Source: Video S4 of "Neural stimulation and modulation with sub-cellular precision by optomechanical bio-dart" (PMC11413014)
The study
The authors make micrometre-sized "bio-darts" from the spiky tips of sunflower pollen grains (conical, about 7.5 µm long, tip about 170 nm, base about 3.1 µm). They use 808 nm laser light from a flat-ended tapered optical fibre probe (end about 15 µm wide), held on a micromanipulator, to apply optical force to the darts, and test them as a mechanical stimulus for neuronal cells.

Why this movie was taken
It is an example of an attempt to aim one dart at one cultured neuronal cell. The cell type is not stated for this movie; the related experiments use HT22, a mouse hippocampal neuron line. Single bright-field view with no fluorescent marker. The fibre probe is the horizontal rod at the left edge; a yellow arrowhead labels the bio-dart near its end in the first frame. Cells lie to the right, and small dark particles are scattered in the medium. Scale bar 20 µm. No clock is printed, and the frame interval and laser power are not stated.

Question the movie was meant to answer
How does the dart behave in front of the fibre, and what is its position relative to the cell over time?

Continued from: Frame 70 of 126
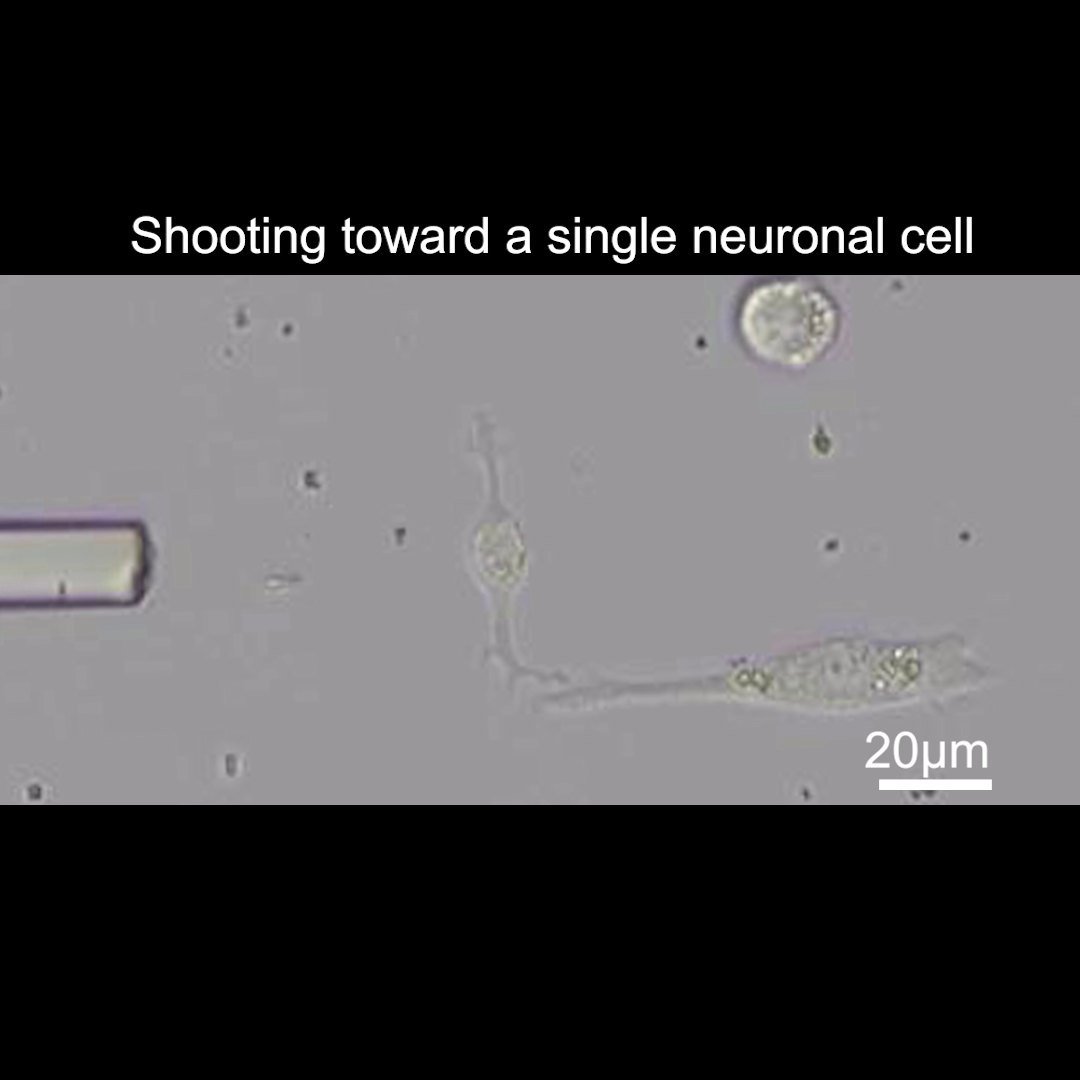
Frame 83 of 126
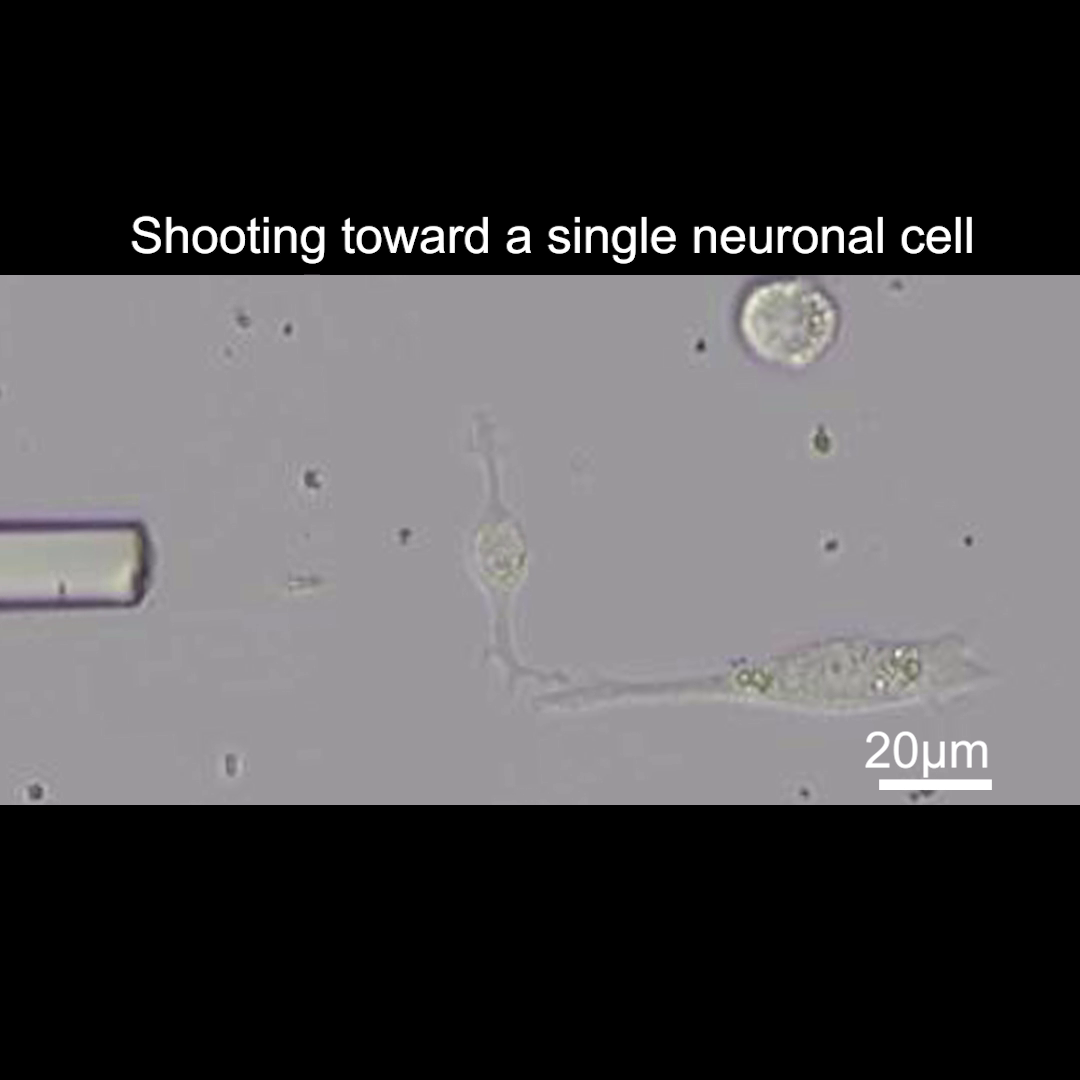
The bio-dart is still carried straight down the beam, under what is probably a sustained, weak optical push. It advances nearly 4 µm toward the bipolar cell in steps all in the same direction, at roughly 0.3 µm per frame, close to its earlier pace. There is no launch-like acceleration; any slight slowing late in the interval is near measurement error. Its narrow end leads and settles almost exactly parallel to the fibre axis, while its lateral offset holds nearly steady, as expected if optical torque outweighs thermal rotation.

The particle ahead of the dart and one far beyond the cell also move about 0.8 µm forward, so weak flow may contribute, but other particles stay put and the dart travels about five times farther.

The tip is now about 27 µm from the bipolar soma, still on course for its edge near the branched process. Neither adherent cell visibly changes shape, so the dart's approach alone has produced no detectable response.

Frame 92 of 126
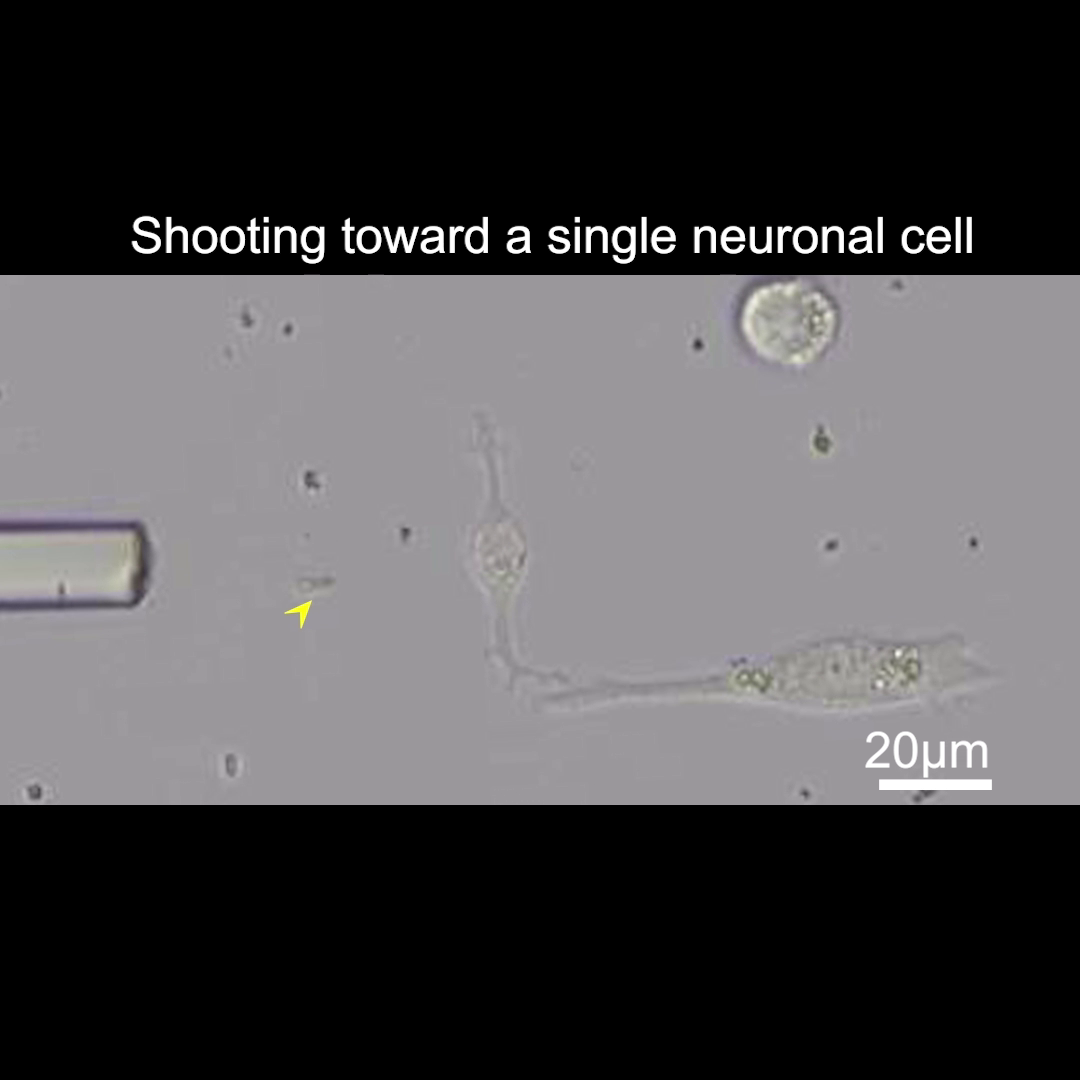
The dart is still being carried passively toward the bipolar cell, probably by weak light pressure balanced by drag; a pollen-wall spine has no motor of its own. It gains about 2.6 µm in small forward steps, close to 0.3 µm per frame, so it keeps its earlier pace although its tip is now some 30 µm beyond the fibre. The push has therefore not faded measurably with distance, as it would if the beam spread strongly over this range. The narrow end still leads within a few degrees of the axis, so the heading remains stable.

A particle far beyond the cell drifts almost 1 µm the same way, while the particle ahead of the dart barely moves. Weak local flow or diffusion could therefore still contribute a share of the dart's motion.

The tip remains about 25 µm short of the soma. The bipolar cell and its neighbour keep their outlines and processes; faint texture changes in the soma are within image noise, so there is no visible cell response.

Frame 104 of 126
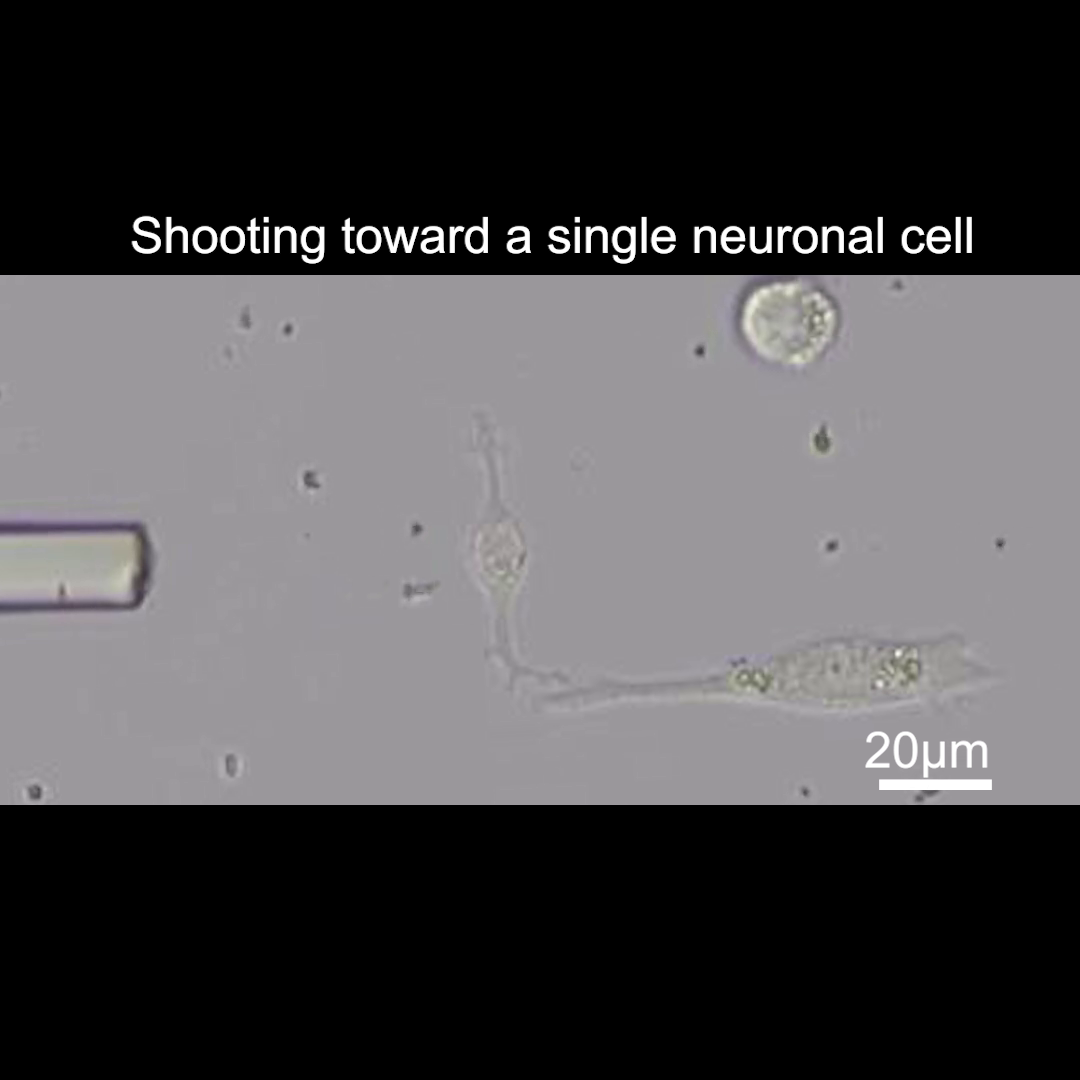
The dart is now launched: after a steady creep it is abruptly driven fast toward the bipolar cell. Through frame 101 it gains about 3 µm at its usual 0.3 µm per frame, which leaves its tip some 22-23 µm from the cell; it then covers roughly 6.5, 5 and 4 µm in three successive frames. In water a body this small speeds up only when the push rises, so laser power was probably increased. Another recording from the same study shows the same two stages, slow alignment and then a sudden fast run.

The two free particles nearest the fibre axis speed up at the same moment, moving forward about 1.5 and 3 µm in those three frames, while most others stay put. Stronger light, or flow driven by it, would do this. A change in playback rate would speed everything, yet the fibre's own slow sideways drift does not jump tenfold, so editing alone explains it poorly, though with no clock it cannot be excluded.

The narrow end still leads, within about 10° of the axis. The dart slips about 1 µm farther off-axis, toward the lower soma margin where the branched process begins, with 8-9 µm left. The cell keeps its shape, as expected before contact.

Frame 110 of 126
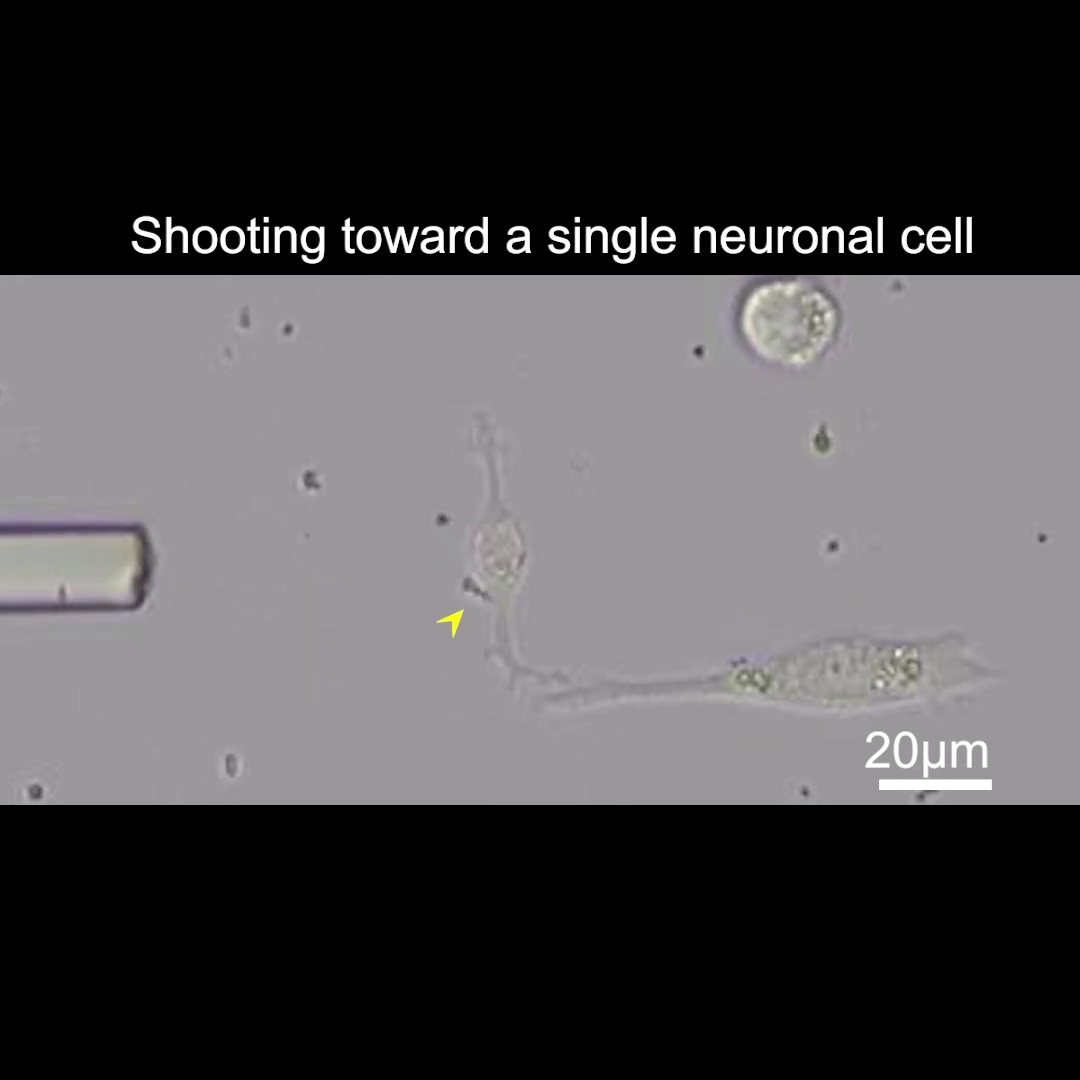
The dart has reached the bipolar cell and is probably caught at its margin, where the soma narrows into the branched process. It covers the final 8-10 µm in one frame, then its forward advance stops. The narrow end stays almost in place while the broad base swings more than 2 µm toward the soma, turning the dart from nearly parallel to about 35° off the fibre axis. Pivoting about the tip suggests contact or adhesion there, with the free base still pushed around it. The dart also looks darker and sharper than before, so it has probably come closer to the height of the cell.

The particle near the soma and one far beyond the cell keep moving forward, about 2 and 3.5 µm after the dart stops, so a general loss of push or flow does not explain the arrest. Both particles took an unusually large step in the same frame as the dart's last jump, so a short gap in the recording may exaggerate that step. Their faster pace persists afterwards, which fits a drive that has stayed raised.

Neither the soma nor its processes visibly bend or retract. A gentle touch, with force borne by the cell cortex, would fit; projection cannot show penetration or exclude a height mismatch.

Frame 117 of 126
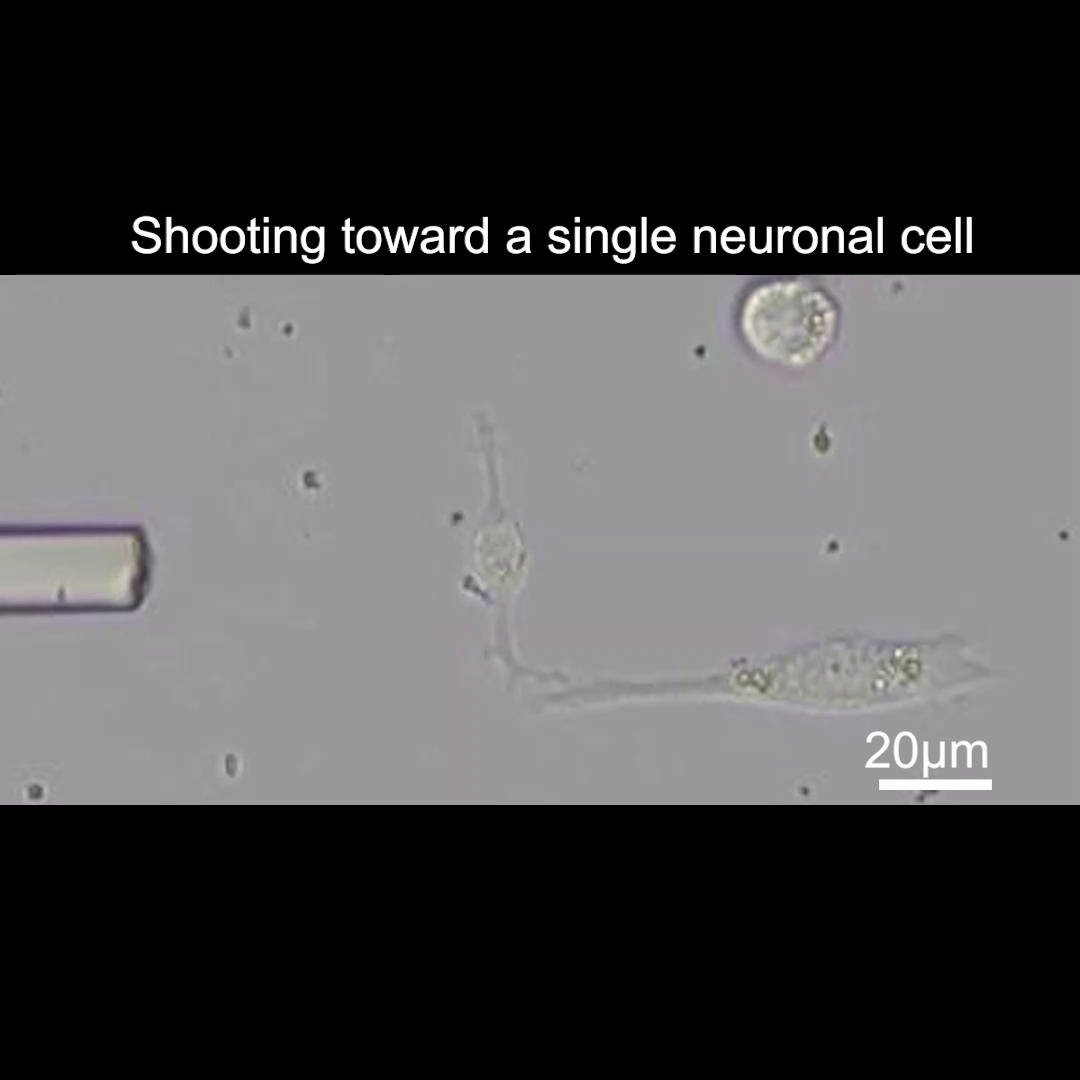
The dart stays caught at the bipolar cell's margin, where the soma narrows into the branched process. It shifts by less than about 0.5 µm and keeps its oblique tilt, so the earlier pivot about its tip has settled. The drive has not simply stopped: the free particle beside the soma moves about 2.5 µm forward and one far beyond the cell almost 4 µm, both steadily. The dart is therefore probably held by adhesion to the membrane or nearby dish, or wedged against the cell, while the medium or light still pushes.

The distant particle outpaces the nearer one, although light should weaken with distance. The nearer one lies about 9 µm off the fibre axis, beyond the fibre's projected edge, while the distant one is only 5-6 µm off it, so uneven illumination could explain the difference; so could flow that is faster higher above the dish, or slowed beside the cell.

The soma, both processes and the neighbour keep their outlines; fainter soma texture is within image noise. The adherent cell bears the contact without visible denting, retraction or displacement, but a calcium response or shallow penetration would be invisible here.

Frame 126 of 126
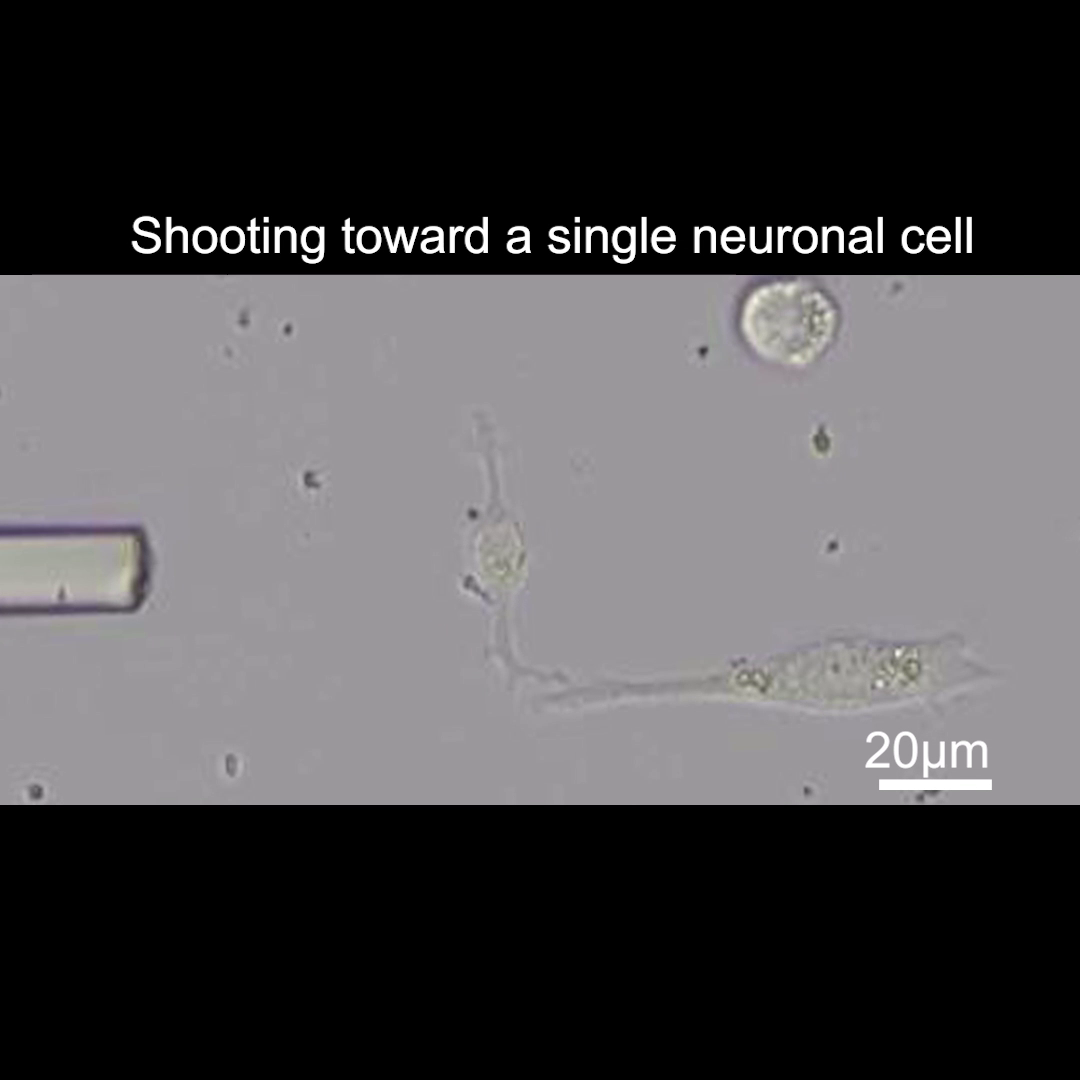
The dart stays arrested beside the bipolar cell, where the soma narrows into its branched process, with no measurable advance or turn. It is not still for lack of drive: the free particle beside the soma moves another 3 µm or so forward, to the base of the unbranched process, and the far particle keeps going until it leaves the view. Adhesion to the membrane or nearby dish, or wedging against the cell, therefore remains the likeliest explanation. True contact is inferred, because the tip-to-membrane gap is near the resolution limit and relative height is unknown.

The bipolar cell keeps its soma and both processes in place, and its neighbour is unchanged, so the cell shows no visible retraction or detachment. Calcium entry or shallow penetration would be invisible here.

Overall, the dart aligns with the beam, travels narrow end first and stops at the cell's edge, off the soma's centre. Optical force probably guided it, but the co-moving particles leave a contribution from flow open.

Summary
The system pairs an adherent bipolar neuronal cell with a rigid pollen-wall spine that has no motor. Light from the fibre should push and align the tapered body, while viscous drag sets its speed. No clock is printed, so timing is by frame number.

Through frame 33 the dart lies oblique, about 12-15 µm from the fibre. By frame 46 it has begun turning and creeping forward. From frame 57 it points nearly along the fibre axis, narrow end first, and it continues at roughly 0.3 µm per frame to frame 101. At frame 102 its pace jumps more than tenfold, with about 22-23 µm to go. Two free particles near the axis speed up with it and stay faster, while the fibre's slow drift does not jump, so a raised drive is likelier than a changed playback rate alone. By frame 105 the dart stops where the soma narrows into the branched process; by 110 it has pivoted about its tip, and it stays there to frame 126. The cell and its spindle-shaped neighbour keep their shape throughout, so the movie shows delivery but no visible cell response.

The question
Partly answered. The dart turns toward the fibre axis (frames 33-57), moves away from the fibre narrow end first (57-105), and stops at the cell's edge rather than the centre of its soma (105-126). Its tip-to-cell gap shrinks from over 40 µm to about 31 µm at frame 70, 25 µm at 92, 8-9 µm at 104, and apparent contact at 105.

Position in projection is therefore clear. Physical contact, penetration, real speed and the force are not: height, frame interval and laser state are unknown. The fibre also shifts about 2.4 µm sideways over the movie, in the dart's general direction of drift, so re-aiming may have helped steer it.

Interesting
First, the dart's base swings more than 2 µm about its tip, to about 35° off the axis, and it stays at the base of the branched process while nearby particles still move. Membrane or surface-coat adhesion could hold it, as could the dish or wedging. Confidence in the arrest is high, in the cause low. Confocal imaging with a membrane dye, then pulling the dart back, would separate these.

Second, a free particle ends beside the base of the unbranched process, and another passes out of view. Both speed up with the dart, so light, beam-driven flow or both could carry them, and the cell may receive stimuli besides the dart. I am fairly sure of the movement, not the cause. Tracer beads off the beam, laser-off periods, a logged laser power and a no-dart control would test it.

Third, the cell shows no visible retraction after contact. Its cortex may bear a gentle load, or the response may be invisible or later. Confidence is moderate for shape only. Calcium imaging with a Piezo1 blocker, a membrane-leak dye and longer recording would test this.

